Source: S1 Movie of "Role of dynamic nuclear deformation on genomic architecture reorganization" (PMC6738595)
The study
The authors ask how the spatial arrangement of DNA in the nucleus is set during differentiation. They use mouse embryonic stem cells lacking both LBR and lamin A/C (Lbr/LamA double knockout, DKO), two proteins that tether heterochromatin to the nuclear envelope, and turn them into neural stem cells and then post-mitotic neurons.

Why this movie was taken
It is part of the basic live description of DKO cells, without drug treatment, from 3 days after neuronal differentiation was induced. DNA is stained with SiR-Hoechst (greyscale); chromocenters are highly condensed, mainly centromeric heterochromatin. Single panel; each frame is a maximum projection of 25 confocal planes 0.5 µm apart, one every 30 min for about 44 h (printed clock hours:minutes, 00:00 to 43:30). Cells migrate, so the nucleus was re-centred and its travel across the dish is not shown. The matching figure marks some objects as cellular debris. Scale bar 10 µm.

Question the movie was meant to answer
How do the nucleus and its chromocenters behave over time in these cells?

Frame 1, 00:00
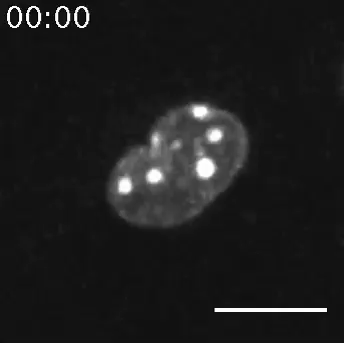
This nucleus belongs to a mouse cell at an early stage of becoming a neuron, and it has lost two of the tethers that normally hold heterochromatin against the nuclear envelope. Mouse centromeres are flanked by AT-rich satellite repeats, which bind Hoechst dyes strongly. The repeats of several of the 40 chromosomes cluster into each compact chromocenter, while the less condensed chromatin stains weakly. In most cell types, LBR and lamin A/C anchor heterochromatin at the periphery. In rod cells of nocturnal mammals, which lack both, it gathers centrally in an inverted layout. The DKO cell lets us ask whether untethered chromocenters move inward and fuse, and whether changes in nuclear shape help bring them together.

The nucleus is now in interphase, with a smooth outline and no condensed chromosomes. It holds five strong chromocenters of unequal size and a few fainter foci, so its centromeric regions are already clustered but not merged into one mass. One chromocenter abuts the envelope and others appear internal, although in a projection these could lie against its upper or lower surface. A thin DNA rim persists, so some peripheral chromatin remains. The nucleus is elongated, about 14 µm, and indented on one side, perhaps because cytoskeletal forces deform an envelope softened by lamin A/C loss.

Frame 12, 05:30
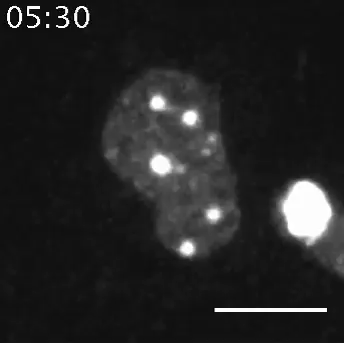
The nucleus is being repeatedly deformed, and its chromocenters meet and part without lasting fusion. Within single half-hours it goes from contracted and lobed (03:00) to broad (03:30), then to two compact lobes, and now to a body about 17 µm long with a waist. Volume growth is unlikely to explain such fast, reversible changes. Flattening, rotation and squeezing by the cytoskeleton of a migrating cell fit better, and lamin A/C loss probably makes the nucleus more compliant, though without a control nucleus this movie cannot show that.

The largest chromocenter remains recognisable while its neighbours change spacing. At 00:30, 01:30 and 04:00 one of them touches or overlaps it in projection, giving a paired body about 3 µm long, and each time five are separate again half an hour later. Two smaller ones do the same at 03:00. Five strong chromocenters remain, three in the larger lobe and two in the smaller, one of them at the edge, so repeated encounters have not yet led to merging. The intensely stained, featureless body nearby is probably debris from a dead cell; its apparent motion partly reflects re-centring.

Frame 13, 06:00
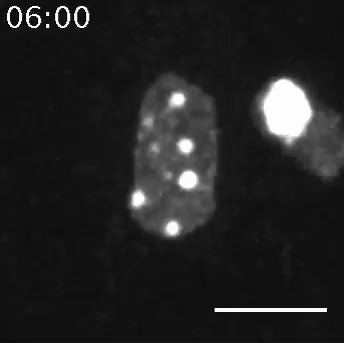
The nucleus has sprung back from its two-lobed form into a smooth-sided capsule about 15 by 7 µm, with no waist. Its projected area is smaller by about a third, which fits a body that has thickened or turned onto its side better than one that has lost volume in half an hour.

It has probably also rolled about its long axis. Three faint foci that lay to one side of the largest chromocenter now lie on the other, and one chromocenter in the former small lobe has likewise changed sides. Such mirroring suggests that the nucleus turned largely as a unit, although one frame per 30 min cannot show the path, and chromatin flow could contribute.

Five strong chromocenters persist, so recoil did not fuse them. Two now sit at the margin, but a roll alone could expose contacts already there. The dead cell nearby shifts by about 9 µm relative to this nucleus. Its dim companion stays pressed against the bright body and is probably part of the same dying cell, so the two are one landmark, and either the living cell or the dead one may have moved.

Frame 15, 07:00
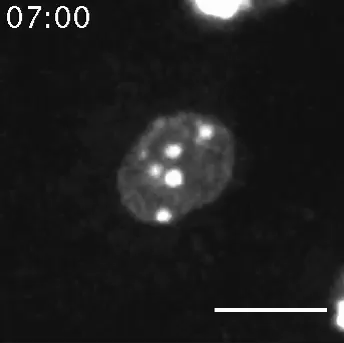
The nucleus has shortened and rounded up during a half-hour in which it and the neighbouring dead cell moved rapidly past each other. Between 06:00 and 06:30 the dead cell shifts by at least 10 µm relative to the nucleus, mostly along the nucleus's former long axis, while the nucleus shrinks from a 15 µm capsule to a broader, indented body. It then regains a smoother oval, about 12 by 9 µm, as the dead cell shifts far less. In migrating neurons, microtubule motors pull the nucleus forward and actomyosin squeezes it from behind. A burst of migration with such forces could explain the change, but one passive landmark cannot show which cell moved.

The chromocenters rearrange with the deformation. Their greatest projected separation falls from about 11 to 7 µm, then rises to about 8 µm. Five remain distinct at 06:30. Now four strong ones and one dimmer focus remain, with two close to the largest. A strong focus hidden in projection is possible, so the dimmer focus alone does not demonstrate fusion. The surviving DNA rim and peripheral chromocenters show that heterochromatin has not fully moved inward.

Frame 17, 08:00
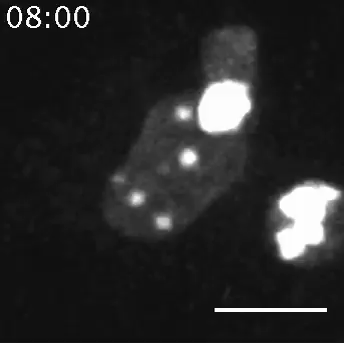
The nucleus contracts further, then stretches out again, so its deformation continues in both directions. It is rounded to roughly 10 µm across at 07:30, with one pointed corner, and by 08:00 is about 15 by 9 µm, though debris overlying one end obscures the exact length. The larger projected area and fainter diffuse DNA suggest flattening, with cytoskeletal tension a likely cause, although a focus change could also dim the signal.

The strong chromocenters follow the stretch, with their widest projected separation rising from about 7 to 10 µm. Two look elongated at 07:30, perhaps from deformation or overlapping neighbours, but compact foci are seen again at 08:00. Four strong chromocenters and a dimmer one at the margin are now visible; another could be hidden by the debris, so the count does not show fusion.

The two debris bodies close from about 28 to 12 µm apart in the last half-hour, so at least one moves by itself, and shifts of debris are weak evidence for this cell's migration.

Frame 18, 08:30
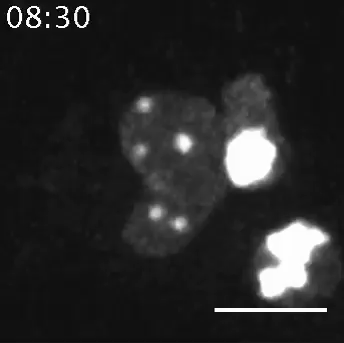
The nucleus buckles again, folding on one flank into a large lobe and a smaller one while the opposite flank stays convex. It keeps its length, about 15 µm, but narrows to roughly 7 µm at the notch. Such a one-sided indentation suggests local force, perhaps from a cytoskeletal bundle or an unstained neighbouring cell, more than uniform contraction. As at 05:30, the waist forms within half an hour.

The chromocenters divide three and two between the lobes. The smaller lobe's pair draws together, from about 3 to 2 µm, yet stays separate, while the widest spacing between strong chromocenters grows to 11 µm. Deformation therefore brings some closer as it parts others.

The debris has slid off the nucleus, and five foci are clear again. The fifth may be the earlier marginal focus, now brighter and moved, or one previously hidden; I cannot tell. Either way, the recovered count argues that the drop to four strong chromocenters at 07:00–08:00 was not lasting fusion.

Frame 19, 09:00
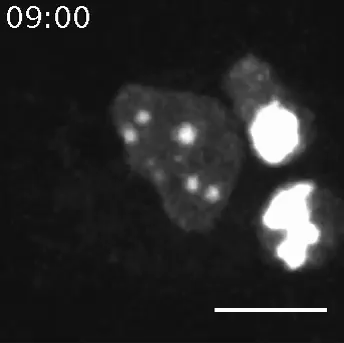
The nucleus is opening out of its fold: the deep notch has relaxed to a shallow concavity and the two lobes have joined into a wedge about 14 µm long, broad at one end. Recovery within half an hour suggests that the local force eased or shifted, with envelope and chromatin elasticity probably restoring the shape.

All five strong chromocenters persist, but their layout changes unevenly. The smaller lobe's pair keeps its spacing, about 2 µm, and its orientation while moving from roughly 7 to 4 µm from the largest chromocenter. Meanwhile the other two, in the former larger lobe, apparently close from about 4 to 2 µm, and one now abuts the margin. A rigid turn in the focal plane cannot change these spacings, so internal deformation, out-of-plane tilt or both must contribute. Faint foci still lie beside the former notch.

Two close pairs now exist without visible fusion, so proximity alone has not been enough for merging over this interval.

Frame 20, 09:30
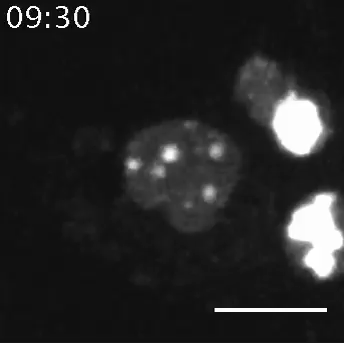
The nucleus draws in from a 14 µm wedge to a rounded body about 10 µm across, leaving a small lobe set off by a sharp notch at its formerly narrow end. The shape therefore did not simply keep relaxing after the fold opened. Contraction around the cell, or a turn of the nucleus toward end-on view, could shorten it. The lobe may be the remnant of the narrow end or a fresh local bulge through a compliant envelope.

Five strong chromocenters remain, and their widest projected spacing falls from about 9 to 7.5 µm. One of the two close pairs has come apart: if position is a fair guide to identity, the pair nearer the narrow end went from about 2 to 4 µm, while the other stayed near 2 µm and now lies closer to the largest chromocenter. Even as the nucleus compacts, then, close neighbours can separate, suggesting that they were not firmly bound, although tilt may contribute. One strong chromocenter still abuts the margin.

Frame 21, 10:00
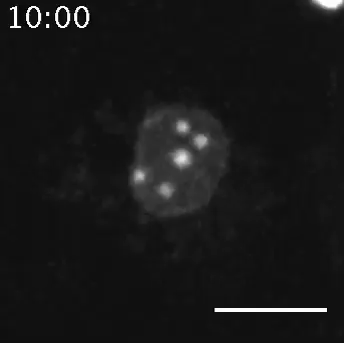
The nucleus loses its small lobe and notch and becomes a smooth oval about 10 by 8.5 µm, so that bulge was reversible within half an hour. Its cell may have made another fast move: both debris bodies and the dim neighbour are displaced, with only part of one bright body still in view, at least 5–10 µm away from its former place. Debris moves on its own too, so this is only suggestive, but recoil of the lobe would fit a nucleus released from a local constriction.

All five strong chromocenters persist, and their widest projected spacing falls from about 7.5 to 6 µm. The largest now lies near the centre of the outline, with two neighbours on either side, each pair about 2–2.5 µm apart. One still touches the margin. Rotation or tilt could produce this more central layout, and the others cannot be matched confidently between frames, so it is not evidence of inward movement. Compaction again brings no visible fusion. The fainter foci are no longer distinct, probably because they turned out of view or overlap brighter DNA.

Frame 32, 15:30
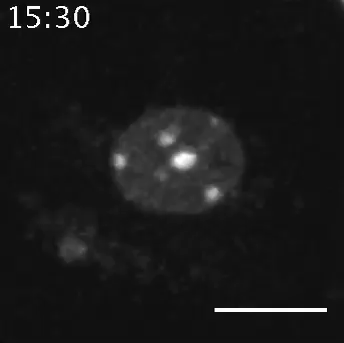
The largest chromocenter has joined a neighbour, the first credible fusion in this nucleus. Before it, the two kinds of outcome could not be told apart from proximity alone: neighbours come within about 1.5 µm of the largest, touching or overlapping it, at 10:30, 11:00, 11:30 and 12:30, and part each time. Five strong chromocenters are still separate at 14:00, the nearest about 2 µm from the largest. By 14:30 there are four, and the largest has become an elongated body about 3 µm long. Its share of all chromocenter signal rises from about 40% to 55%, the sum expected for the old largest body plus one neighbour. At 15:30 that larger share persists although the body has turned and shortened to about 2.5 µm, so a chance overlap is unlikely. Surface tension between heterochromatin domains could drive such a joining, as could chromatin bridging between the satellite arrays.

The nucleus folds into a bean at 12:00, becomes a teardrop at 13:00, then settles into an oval now about 11.5 by 9.5 µm. The joining thus appears after the strong deformation, which may have helped the encounter but did not coincide with it. The brightening of all DNA at 12:30–13:00 is transient without marked shrinkage, so it need not mean condensation. Two chromocenters still lie near the margin, so inversion remains incomplete.

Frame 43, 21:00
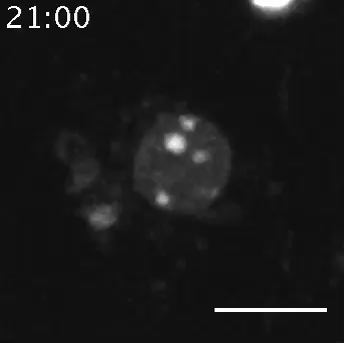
The fusion first seen at 14:30 looks lasting. Four strong chromocenters remain at nearly every time through 21:00, and the largest keeps more than half of the chromocenter signal through several turns and shape changes, so merging is likelier than overlap. Its outline does not settle steadily. It is nearly round at 16:00, oval at 16:30, round at 17:30, oval again at 18:30 and round at 20:00, about 2 µm across. Turning of a body that is still somewhat elongated, or chromatin pulling on it, could produce this, so its shape does not establish liquid-like rounding.

Contact does not always commit neighbours. Two others lie within about 1.5 µm at 16:30 and 17:00 but separate by 17:30. Another touches or overlaps the largest at 19:00, yet four distinct bodies are visible at 19:30, and a similar contact at 20:30 has opened to more than 2 µm by 21:00.

The nucleus lengthens to about 13–14 µm at 18:00 beside a bright, probably dead body, which may press on it, and recovers an oval by 19:00. After 20:00 it rounds to about 8.6 µm, losing roughly a third of its projected area; thickening or reorientation could account for this. Two chromocenters still lie at the margin, so inversion remains incomplete.

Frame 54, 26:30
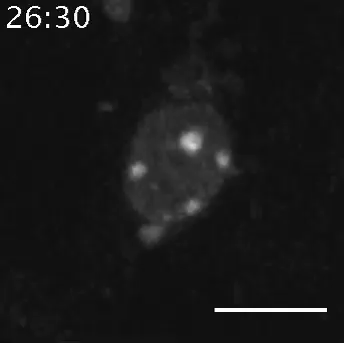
The fused chromocenter holds together through another five hours of turning and deformation, while neighbours that touch it part again. At 22:30 and 23:30 a smaller chromocenter lies only 1.6–1.8 µm from its centre, touching or overlapping it in projection, and each time it is about 3 µm or more away half an hour later. Four strong chromocenters are otherwise distinct, and the largest stays compact and nearly round, about 2 µm across, with more than half of the chromocenter signal, so the earlier coalescence is now well supported and no second one follows.

The nucleus brightens briefly at 21:30, broadens by 22:00, rounds by 23:00, elongates to roughly 12.5 by 7.5 µm at 24:00, then settles into an oval, now about 11 by 9 µm. Between 24:00 and 24:30 the three smaller chromocenters switch sides around the largest, suggesting a roll about the long axis. All neighbours now lie at least 3 µm from the largest, so even contacts are not enough to ensure merging.

All three smaller chromocenters now lie at or near the margin, while the largest stays off it. It is probably internal, although a projection cannot exclude contact above or below. Fusion and inward placement may go together, but one nucleus cannot establish that. Inversion remains partial.

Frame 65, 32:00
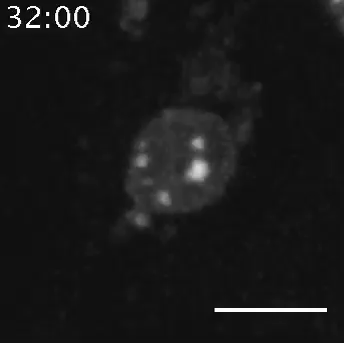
The nucleus keeps turning and gently changing shape, and its chromocenters meet without fusing again. A neighbour lies about 2 µm from the largest at 30:00, and at 30:30 one sits against it as a small bud, 1.5 µm from its centre, with only three bodies distinct. By 31:00 four are separate and none is closer than about 4 µm to the largest, so that contact was brief or an overlap in projection. Two smaller ones also come within about 2 µm at 29:00, then lie apart, and a neighbour is now about 2.4 µm from the largest. The earlier coalescence has thus been followed by no further merging for about 17 hours. Chromosome arms may pull touching bodies apart again, or the bodies may pass at different depths.

The nucleus lengthens to about 12 µm at 27:30 and is now about 10 by 9 µm, without the deep folds of the first 12 hours, so forces on it have probably eased. A small DNA-stained body, debris or possibly a micronucleus, stays by the same pole while chromocenters rearrange, which suggests the nucleus turns inside its cell. In cerebellar granule neurons kinesin-1 rotates the nucleus (PMC11310688), so motor-driven turning is plausible here.

One smaller chromocenter now lies about 3 µm inside the outline, so the all-marginal layout at 26:30 partly depended on the view. Two remain near the margin, and inversion is still incomplete.

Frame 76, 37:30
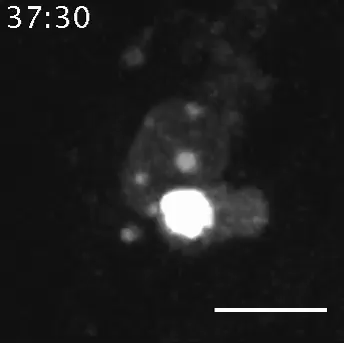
The dividing line between the fused chromocenter and its unfused neighbours holds: four strong chromocenters are present at every sampled time, about 23 hours after the joining. The nearest neighbour comes within about 2.3 µm of the largest at 35:00, then lies more than 4 µm away by 37:30. Reshuffling continues while the nucleus stays a smooth oval about 11–12 µm long, so large deformation is not needed to move chromocenters past one another. Rotation probably accounts for much of this, with internal chromatin motion possible.

A saturated body about 4.5 µm wide, probably a dead cell's collapsed nucleus, arrives after 35:00 and covers part of one end by 37:30. The nearby small bodies hardly shift, so the dead cell is moving, not this one. The nucleus shows no deep fold, although the covered margin is hidden.

The three smaller chromocenters are again near the outline, with the largest inside it, so inversion remains partial. The largest looks dimmer now, but focus could explain that in one frame.

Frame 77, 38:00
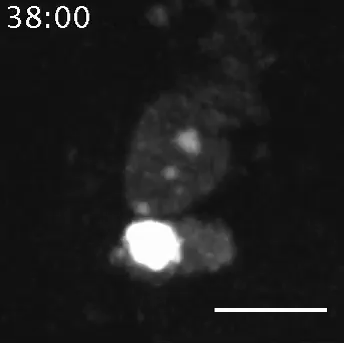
The nucleus has probably rolled or tilted, and one chromocenter is lost from view without good evidence that it fused. Only three strong chromocenters are now distinct, and the largest has changed from a compact disc to an angular body about 2.3 µm long. Its area has not grown, however, staying near 3.4 µm², whereas the first fusion and the later touching pairs enlarged it by about the size of a small chromocenter. The missing focus was probably the one that lay about 4.6 µm away at the nuclear pole far from the dead cell, although identities are uncertain. It more likely lies behind brighter DNA or has dimmed by moving out of focus.

One smaller chromocenter now lies about 3.5 µm inside the outline, so the all-marginal layout at 37:30 again depended partly on the view. Another still sits at the margin beside the dead cell, so inversion remains partial.

The dead cell and its dim partner have slid off the nucleus by about 4 µm, exposing a smooth oval about 11 by 9 µm, with no deep fold where the margin was hidden.

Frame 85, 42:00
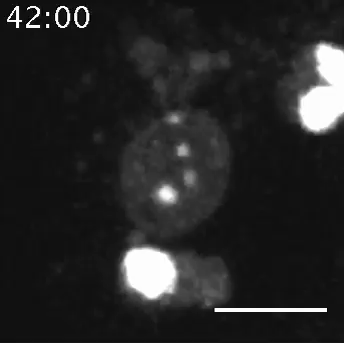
The chromocenter lost from view at 38:00 is back by 38:30, and four persist, so it had been hidden or out of focus. At 40:00 the largest looks elongated again although three others are visible beside it, so its outline alone is a poor sign of merging. Two small neighbours lie only about 1 µm apart at 41:30, yet all four are now spaced 2.5–3 µm along a curved row. Only the first fusion has lasted, some 27 hours.

At 40:30 the nucleus brightens about threefold, without shrinking, while the dim part of the dead cell does not. A shift into the imaged depth or altered dye retention fits better than chromatin condensation. This clearest view shows four large chromocenters inside the nucleus, a DNA rim and three small foci on it, so some heterochromatin still contacts the periphery.

The nucleus contracts to about 8.5 µm at 41:30, then re-expands to 11 by 10 µm. The largest chromocenter stays inside the outline; just one smaller one now touches it, so inversion remains partial.

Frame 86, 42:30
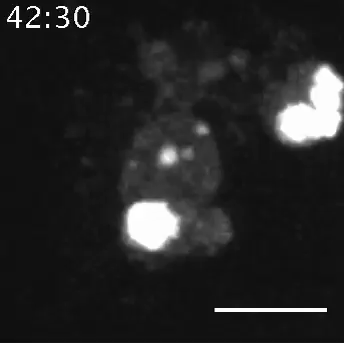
The nucleus has probably rolled or tilted again as a dead cell slid against it, and one chromocenter is lost from view without evidence of fusion. The curved row of four is gone: the largest chromocenter remains compact, about 2 µm across, with a dimmer neighbour only about 1.7 µm away, while another lies at the margin. A faint focus on the opposite side may be the fourth, turned or out of focus, or a minor focus. The missing body could equally be behind the dead cell or overlapping another chromocenter. The largest has neither grown nor elongated as it did in the first fusion.

The dead cell and its dim partner shift by about 4 µm relative to the nucleus and cover one end, whereas the dim bodies beyond the other end shift only about 1 µm, so the dead cell mainly moved by itself. The visible nucleus is slightly narrower, about 9 µm wide, with no deep fold. The largest chromocenter still lies inside the outline and one stays marginal, so inversion remains partial.

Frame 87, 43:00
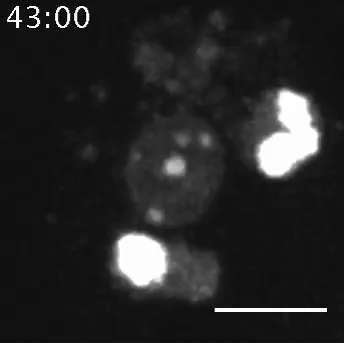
The fourth chromocenter was probably hidden, not fused. As the dead cell slides about 3 µm off the nucleus, a strong focus is exposed at the nearby margin. If it kept its position relative to the largest chromocenter, the dead cell would have covered it at 42:30. The faint focus I offered then as a possible fourth is still visible beside four stronger ones, so it is probably a minor focus.

The largest chromocenter, the marginal one far from the dead cell and the faint focus keep their spacing to within about 0.5 µm, yet the dim neighbour shifts by roughly 2.4 µm relative to them. It backs away from the largest, from 1.7 to 2.6 µm. A rigid turn in the focal plane cannot do this. Independent motion through the chromatin would, but tilt could displace a body at another depth.

The nucleus is now a smooth oval about 10 by 9 µm. The largest chromocenter remains compact and inside the outline while two smaller ones lie near the margin, so inversion remains partial.

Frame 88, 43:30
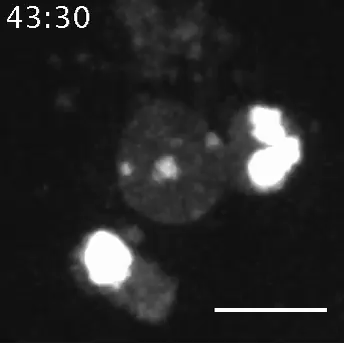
The nucleus spreads and its chromocenters change view or place again, ending the movie without proof of a second lasting fusion. Its outline grows from about 10 by 9 to 11 by 9.5 µm, probably by flattening or turning. The largest chromocenter gains a dimmer shoulder on one side and its projected area rises from about 3.3 to 4.4 µm², roughly the addition of one small chromocenter. A neighbour is therefore probably touching or overlapping it, but every earlier contact of this kind after the first fusion came apart.

The faint focus keeps nearly the same distance from the largest, about 3.5 µm, yet is now bright at the margin, so it is probably a full chromocenter seen earlier out of focus. The dim neighbour has nearly faded, which suggests tilt or refocusing. The focus exposed at 43:00 is gone, while a dim body lies outside the nucleus beside the departing dead cell; it may have been debris, weakening that identification.

A second, lobed dead body has drawn up against the opposite flank, close to another marginal chromocenter, without visibly indenting the nucleus. Two chromocenters remain marginal and the largest lies inside: after 44 hours inversion is partial, with one well-supported fusion.

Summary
In a normal nucleus, LBR and lamin A/C tether heterochromatin to the envelope. This DKO nucleus lacks both, so its chromocenters should be freer to move inward and merge, with envelope deformation and chromatin motion bringing them together. From 00:00 to about 13:00 the nucleus repeatedly folds, stretches and recoils within half-hours, probably under cytoskeletal forces. Five strong chromocenters change spacing, and neighbours repeatedly touch or overlap the largest and part again. Five are still separate at 14:00; at 14:30 there are four, the largest is elongated, and its share of the chromocenter signal has risen from about 40% to 55%, the sum of the old largest body and one neighbour. That larger share lasts to the end of the movie, which makes this a true joining. Afterwards the nucleus mostly turns and changes shape gently. Further contacts with the largest (19:00, 20:30, 22:30, 23:30, 30:30) all come apart within half an hour. At 38:00 one chromocenter is only lost from view, and at 43:30 a shoulder on the largest probably marks another contact. The largest usually lies inside the outline, while smaller ones often lie near it, so inversion remains partial.

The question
The movie answers partly. The nucleus is highly dynamic: it folds strongly early (05:30, 08:30, 12:00), then mostly rounds, turns and flexes. Its chromocenters meet often, but only one of about a dozen apparent contacts lasts, so encounter is common and commitment rare. Fusion followed the deepest folding but did not coincide with it, so the movie cannot show that deformation caused it. The outcome also varies between cells: two other DKO nuclei filmed the same way in this study come down to a single compound body by about 16–19 h, while this one still has several at 44 h. Projection hides depth, 30-min sampling misses paths, and without a nucleus that keeps its tethers the movie cannot show what their loss contributes.

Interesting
1. The merged chromocenter shortens within about 1.5–3 h but then alternates between round and oval (oval at 16:30, 18:30, 28:00 and 30:00). In the two companion nuclei the final body stays elongated for a day or more. Complete liquid-like rounding is therefore not supported, and work in mouse fibroblasts found that chromocenters behave like collapsed chromatin globules more than liquid droplets (PMC7163299). Fusion is fairly secure; its material basis is not. Image in 3D every few minutes, and measure HP1 and satellite-DNA mobility by FRAP and locus tracking.

2. Chromocenters seem to touch, then part, before and after the one fusion (00:30, 01:30, 04:00, 10:30–12:30, 19:00, 22:30, 23:30, 30:30). Intervening chromatin or chromosome-arm connections may oppose merging, or some bodies may pass at different depths. Confidence is high for projected contact but low for true contact. Label individual satellite arrays and follow them in 3D, with and without chromatin decompaction.

3. The fused, largest chromocenter usually lies inside the outline while smaller ones often sit near it. Remaining envelope attachments may hold small bodies, or size may favour central placement. Confidence is low, because tilt alters apparent position and the largest was already off the margin at 00:00. Measure 3D distance to a labelled envelope against chromocenter volume in many nuclei, before and after fusion.

